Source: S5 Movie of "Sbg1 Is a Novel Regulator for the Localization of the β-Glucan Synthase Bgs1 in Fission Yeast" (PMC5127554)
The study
The authors work on cytokinesis and cell-wall building in the fission yeast Schizosaccharomyces pombe. They characterize Sbg1, a small, little-studied essential protein with a transmembrane helix, and ask how it relates to Bgs1, the transmembrane enzyme that makes the linear β-1,3-glucan of the primary septum (the wall laid down between dividing cells).

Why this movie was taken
It is part of the comparison of where the two proteins are in living cells. The strain carries mEGFP-Sbg1 and tdTomato-Bgs1 and was grown in rich medium (YE5S) in exponential phase for 36 h; no drug treatment is mentioned. Three panels show the same field: left, Sbg1 alone (shown in grey); middle, Bgs1 alone (shown in grey); right, the merge, with Sbg1 green and Bgs1 red. It is one focal plane, not a projection, filmed continuously at a stated 1.1 frames per second. The printed clock (min:sec) runs from 00:00 to 01:00. No scale bar is visible in the frames.

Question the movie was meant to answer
Where in the cell are the Sbg1 and Bgs1 signals, and how do their positions compare over about a minute?

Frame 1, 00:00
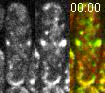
The system is the wall-building machinery of a fission yeast cell preparing to divide. Normally an actomyosin ring assembles beneath the plasma membrane at mid-cell and then constricts. Behind its leading edge, Bgs1 makes the linear β-1,3-glucan of the primary septum, so inward wall growth accompanies the ring. Bgs1 spans the membrane, so it must arrive by secretory vesicles; in other work it also marks growing tips. Sbg1 has a transmembrane helix too, and the movie asks whether it shares Bgs1's sites and travels with it.

At the start, the central cell has both proteins concentrated at its division site. Each forms two bright cortical spots facing each other at mid-cell, as expected when one focal plane cuts a ring. The spots lie near the cell sides with no continuous band between them, so the septum is probably at or before an early stage of ingrowth.

Both proteins also line the lower end in a matching crescent, whereas the upper end carries patchy Bgs1 and weaker Sbg1. Inside the cell, a compact Bgs1 punctum just above the division site has a fainter Sbg1 counterpart, possibly a shared trafficking compartment. Other internal puncta match less clearly, and co-travel cannot be judged from one frame.

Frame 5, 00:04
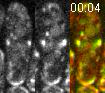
The dividing cell keeps both proteins anchored at its division site while its internal pool is more mobile. Over four seconds the paired cortical spots hold their positions in both channels and do not move closer. That is expected, since ring constriction in fission yeast takes tens of minutes. The matching crescent at the lower end also persists.

By contrast, the bright Bgs1 patch at one shoulder of the upper end breaks up and fades, probably because its membranes moved along the cortex or left the focal plane. The punctum above the division site barely shifts, so a slow or tethered compartment fits better than a vesicle in rapid transport. A faint inward tail beside one division-site spot might be vesicles nearby, but no delivery is resolved.

One caution amends my earlier note: structures stronger in the Bgs1 panel take Sbg1's assigned merge colour, so which protein dominates unequal puncta is uncertain; the shared sites are unaffected.

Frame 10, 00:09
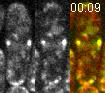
The dividing cell keeps Bgs1 and Sbg1 anchored at the division site while one internal compartment apparently carries both. The cortical spots stay paired in both channels without moving inward, whereas the punctum just above them creeps toward the cell interior by roughly a tenth of the cell width. Its Sbg1 and Bgs1 signals follow similar paths over five seconds, so shared trafficking is better supported than a chance overlap. The signals only partly coincide, with Sbg1 lying slightly nearer the division plane, which could mean neighbouring membranes or movement between exposures. Such slow drift fits a Golgi or endosomal element better than a vesicle hauled rapidly along actin, though no marker here identifies it.

The faint oblique tail below one division-site spot is still there in both channels, so it is more likely a membrane compartment lying near the site than a single vesicle passing by; no vesicle is seen to dock. Both proteins remain at the lower tip, in a patchier crescent. Bgs1 at the upper tip brightens again between 00:05 and 00:08, so its earlier fading was a fluctuation.

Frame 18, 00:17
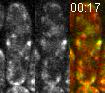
The dividing cell holds both proteins at its division site while Bgs1-rich membrane moves nearby. Around 00:10 a Bgs1 punctum lies directly against one cortical spot, on its lower-tip side. By 00:12 it has separated inward and away, and it then blends into the oblique tail below that spot. Sbg1 shows no equally distinct counterpart. This path could mean retrieval by endocytosis, but a trafficking compartment passing the cortex, or leaving focus, would look the same.

The paired spots come no closer. In the opposite spot Bgs1 falls from about 00:12, by roughly a third more than the bleaching that dims Bgs1 everywhere, and Sbg1 there eases down too. The first spot keeps pace with bleaching or better, so the loss is local: that part of the ring may have lost protein or tilted out of focus.

The compartment above the division site reverses its drift after 00:12 and stays bright in Sbg1. Its Bgs1 becomes faint, yet a weak signal still sits with Sbg1 in several frames, so the fading does not show that the two proteins are sorted apart.

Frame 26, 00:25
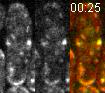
The dividing cell now loads its two division-site spots unequally, and both proteins follow the same pattern. In one spot Sbg1 brightens by roughly a quarter over the interval, while Bgs1 loses little despite bleaching. In the opposite spot Bgs1 stays weak and diffuse and Sbg1 flickers. Neither spot moves inward. A tilted or uneven ring is plausible, as is unequal delivery; the movie does not separate them.

Internal membranes also agree better. A small punctum on the flank of the upper half, seen in Sbg1 for several seconds, has a matching Bgs1 signal from 00:22 to 00:25. The compartment above the division site keeps Sbg1 with a faint Bgs1 counterpart. Along one side near the lower tip both proteins gather into a streak from about 00:18, although individual Bgs1 beads, as at 00:21, do not each have an equal Sbg1 partner.

A discrete Bgs1 punctum at one corner of the lower tip fades after about 00:20, leaving by 00:25 a thin arc shared by both proteins. Its membrane left the focal plane or, less certainly, fused with the surface.

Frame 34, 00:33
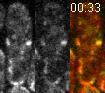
The dividing cell strengthens a membrane pool holding both proteins along one side near its lower tip, while its division site stays in place. The streak along that side was already building, and by about 00:30 it is roughly 1.5 times as bright in Sbg1 as at 00:17, with Bgs1 doubling once bleaching is allowed for. At 00:28 Bgs1 sharpens into a punctum coinciding with a compact Sbg1 spot, and then both form a matching, beaded streak again. The parallel change suggests a shared compartment or a group of cortical vesicles. The membrane may be gathering beside the cortex or entering the focal plane; fusion is not resolved.

Neither division-site spot moves inward. The brighter spot reaches its highest level in both proteins around 00:28–00:31, while the opposite one stays low in Bgs1. Around 00:32 the brighter spot slants inward in both channels, along the oblique tail below it, too fleeting to be septum growth.

The compartment above the division site fades in both proteins, probably by leaving focus. The flank punctum in the upper half shifts slightly toward the division plane by 00:32, with weak Bgs1 beside its Sbg1, whereas a Bgs1 punctum elsewhere in that half at 00:33 has little Sbg1.

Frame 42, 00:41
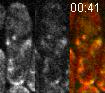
The dividing cell now brings both proteins clearly together again in the compartment above its division site. Sbg1 there sharpens from about 00:34 and stays bright from 00:37, with a Bgs1 punctum matching its position and small movements in nearly every frame. The two therefore probably share this membrane, and the earlier dim spell looks like loss of focus rather than departure of one protein.

The formerly brighter division-site spot loses its compact form and dims in both channels after about 00:35. The oblique strand below it stands out in Sbg1 and, once the fading of Bgs1 is allowed for, is about as enriched in Bgs1. Its angle away from the division plane argues against septum ingrowth; a membrane compartment beside the site is likelier, but neither delivery nor retrieval is resolved. Sbg1 in the opposite spot holds steady, so general bleaching does not explain the dimming; local focus or redistribution could.

The lower side streak separates into two Sbg1 clusters with fainter Bgs1, and both proteins remain at the lower tip.

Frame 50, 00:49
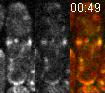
The dividing cell restores a compact cluster of both proteins at the division-site spot that had dimmed. Sbg1 and Bgs1 tighten there from about 00:44 and are brighter by 00:49, so the dimming was temporary and fits local refocusing or redistribution better than lasting loss. The oblique strand beside it weakens but persists. At 00:46 a distinct Sbg1 punctum sits on it near the spot, without a clear Bgs1 partner, and is gone by 00:48; whether it docked or left focus is unresolved.

The shared compartment above the opposite spot moves almost to the division plane, covering about an eighth of the cell width in eight seconds. That continues a slow approach that has run since the start, far slower than a motor-driven vesicle. Its Sbg1 dims around 00:45, appears joined to that spot at 00:46–00:48, then separates at 00:49, so close passage or brief contact is likelier than complete fusion. Its faint Bgs1 ends slightly farther inward, possibly in neighbouring membrane or displaced between exposures. Bgs1 in the adjoining spot sharpens at 00:49, but one frame cannot show delivery.

Both proteins still share the lower side clusters and tip arc.

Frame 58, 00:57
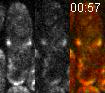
The dividing cell brings its shared trafficking compartment up against one division-site spot, and both proteins strengthen there. The compartment's Sbg1 is still separate at 00:50. From 00:51 to 00:54 it is continuous with the spot, which stretches inward, and Bgs1 broadens along the same line while becoming brighter despite bleaching. At 00:56 Sbg1 again shows two lobes, the inner one with little Bgs1, and by 00:57 only a compact cortical spot remains. The compartment may have fused within about a second or left the focal plane. In other work, secretory membrane arriving at the division site often stays still for a few seconds before spreading out, which may be tethering and fusion (PMC4833314). This contact would fit, but one frame after it cannot show that cargo stayed, and the brief elongation is not septum growth.

In the opposite spot both proteins largely hold their level, Bgs1 losing little more than bleaching predicts, and Sbg1 keeps an oblique tail. Along the lower side, the shared clusters tighten around 00:52–00:54 and then become diffuse. Both proteins still line the lower tip, Bgs1 mainly on one side of it. Over nearly a minute, the division site remains their steadiest shared location.

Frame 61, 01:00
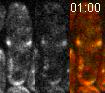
The dividing cell ends the minute with Sbg1 and Bgs1 still together at its division site, while its internal membranes keep rearranging. Both cortical spots persist in both channels and move no closer, as expected over a time much shorter than ring constriction. The compartment that met one spot does not reappear as a separate Sbg1 punctum. The spot it met stays brighter than it was around 00:40: Bgs1 is about 1.7 times as strong in spite of bleaching, with little change in the opposite spot, while Sbg1 is up by a quarter or so at both. That is compatible with delivery of Bgs1, but the spot was as bright in the first ten seconds, so refocusing or ordinary fluctuation could give the same result. In the opposite spot, Sbg1 slants inward again at 01:00 while Bgs1 stays rounded, probably because Sbg1-bearing membrane lies beside the cortex.

Along the lower side, diffuse Bgs1 gathers into a punctum by 00:59–01:00 within a longer Sbg1 streak, so the proteins share that region without matching distributions. Sbg1 lines the lower tip more broadly than Bgs1. The cortical overlap supports a shared site of action, but does not by itself show binding or joint transport.

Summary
Bgs1 makes linear β-1,3-glucan for the primary septum behind the constricting actomyosin ring. As a transmembrane protein it must be delivered by membrane traffic, and the movie compares its location with that of Sbg1. From 00:00 to 01:00 the dividing cell keeps both proteins in two opposed cortical spots at mid-cell, probably a ring cut by the focal plane. The spots move no closer, as expected over one minute. Both proteins also line the lower tip throughout.

The amount in each spot fluctuates, and the two proteins fluctuate together: one spot rises to about 00:30, dips around 00:40 and recovers, while the other follows its own course. Internal membranes are more mobile. A punctum above the division site carries both signals, drifts toward the division plane by about a third of the cell width, and touches one cortical spot at 00:46–00:57. A shared streak along the lower side builds up gradually, mainly from 00:18 to 00:30.

The Bgs1 panel fades to about 40% across the field, neighbouring cells included, against about 83% for Sbg1, probably from bleaching. Late weakness of Bgs1 is therefore often a detection limit.

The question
The movie answers this largely for location. Sbg1 and Bgs1 share the division site (00:00, 00:09, 00:49, 01:00) and the lower tip, most evenly around 00:25. After 00:14 their levels in the same spot track each other (correlation about 0.8–0.9, against −0.2 to 0.3 between proteins in opposite spots), though focus or ring tilt could contribute. They also share the compartment above the division site (00:00–00:12 and 00:34–00:43, with weak Bgs1 between), the oblique strand below one spot, the lower side streak, and a flank punctum in the upper half (00:22–00:25). Some puncta still match poorly (00:10, 00:33, 00:46). Joint transport is suggested by the compartment's shared path; binding and dependence are not shown.

The merge colours conflict with the stated panel identities: middle-panel-only structures take Sbg1's colour. Either the merge or the panel labels are reversed, so which protein dominates unequal puncta, and which one bleached, is uncertain; the shared sites are unaffected.

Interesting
1. The lower tip keeps both proteins while they occupy the division site; the upper tip holds less throughout. In the paper's Sbg1 movie, a vehicle-treated cell with a bright division band has nearly bare tips. This cell may be early in division and not yet have cleared its old growth zone, or the touching neighbour contributes signal. Persistence is clear, its cause uncertain. Test with ring and spindle-pole markers, birth-scar staining and time-lapse of isolated cells.

2. A compartment meets one division-site spot at 00:46–00:57 and then disappears, and Bgs1 there ends about 1.7 times as strong as at 00:40–00:43, unlike the opposite spot. It could be fusing, passing the cortex or leaving focus. Brefeldin A depletes Sbg1 puncta in the paper's other movie, so a secretory-pathway compartment is plausible. Contact is moderately certain, delivery suggested but not proven, because the spot was equally bright early on. Test with Golgi, endosome and exocyst markers, fast three-dimensional imaging and exocyst mutants.

3. Both proteins gather in a lateral streak near the lower tip, faint at first and stronger from about 00:18, away from either wall-building site. It may be clustered vesicles, endocytic membrane or a cortical domain. Its presence is fairly certain, its identity unknown. Test with actin-patch and eisosome markers, latrunculin A, and simultaneous two-colour imaging with single-label controls.

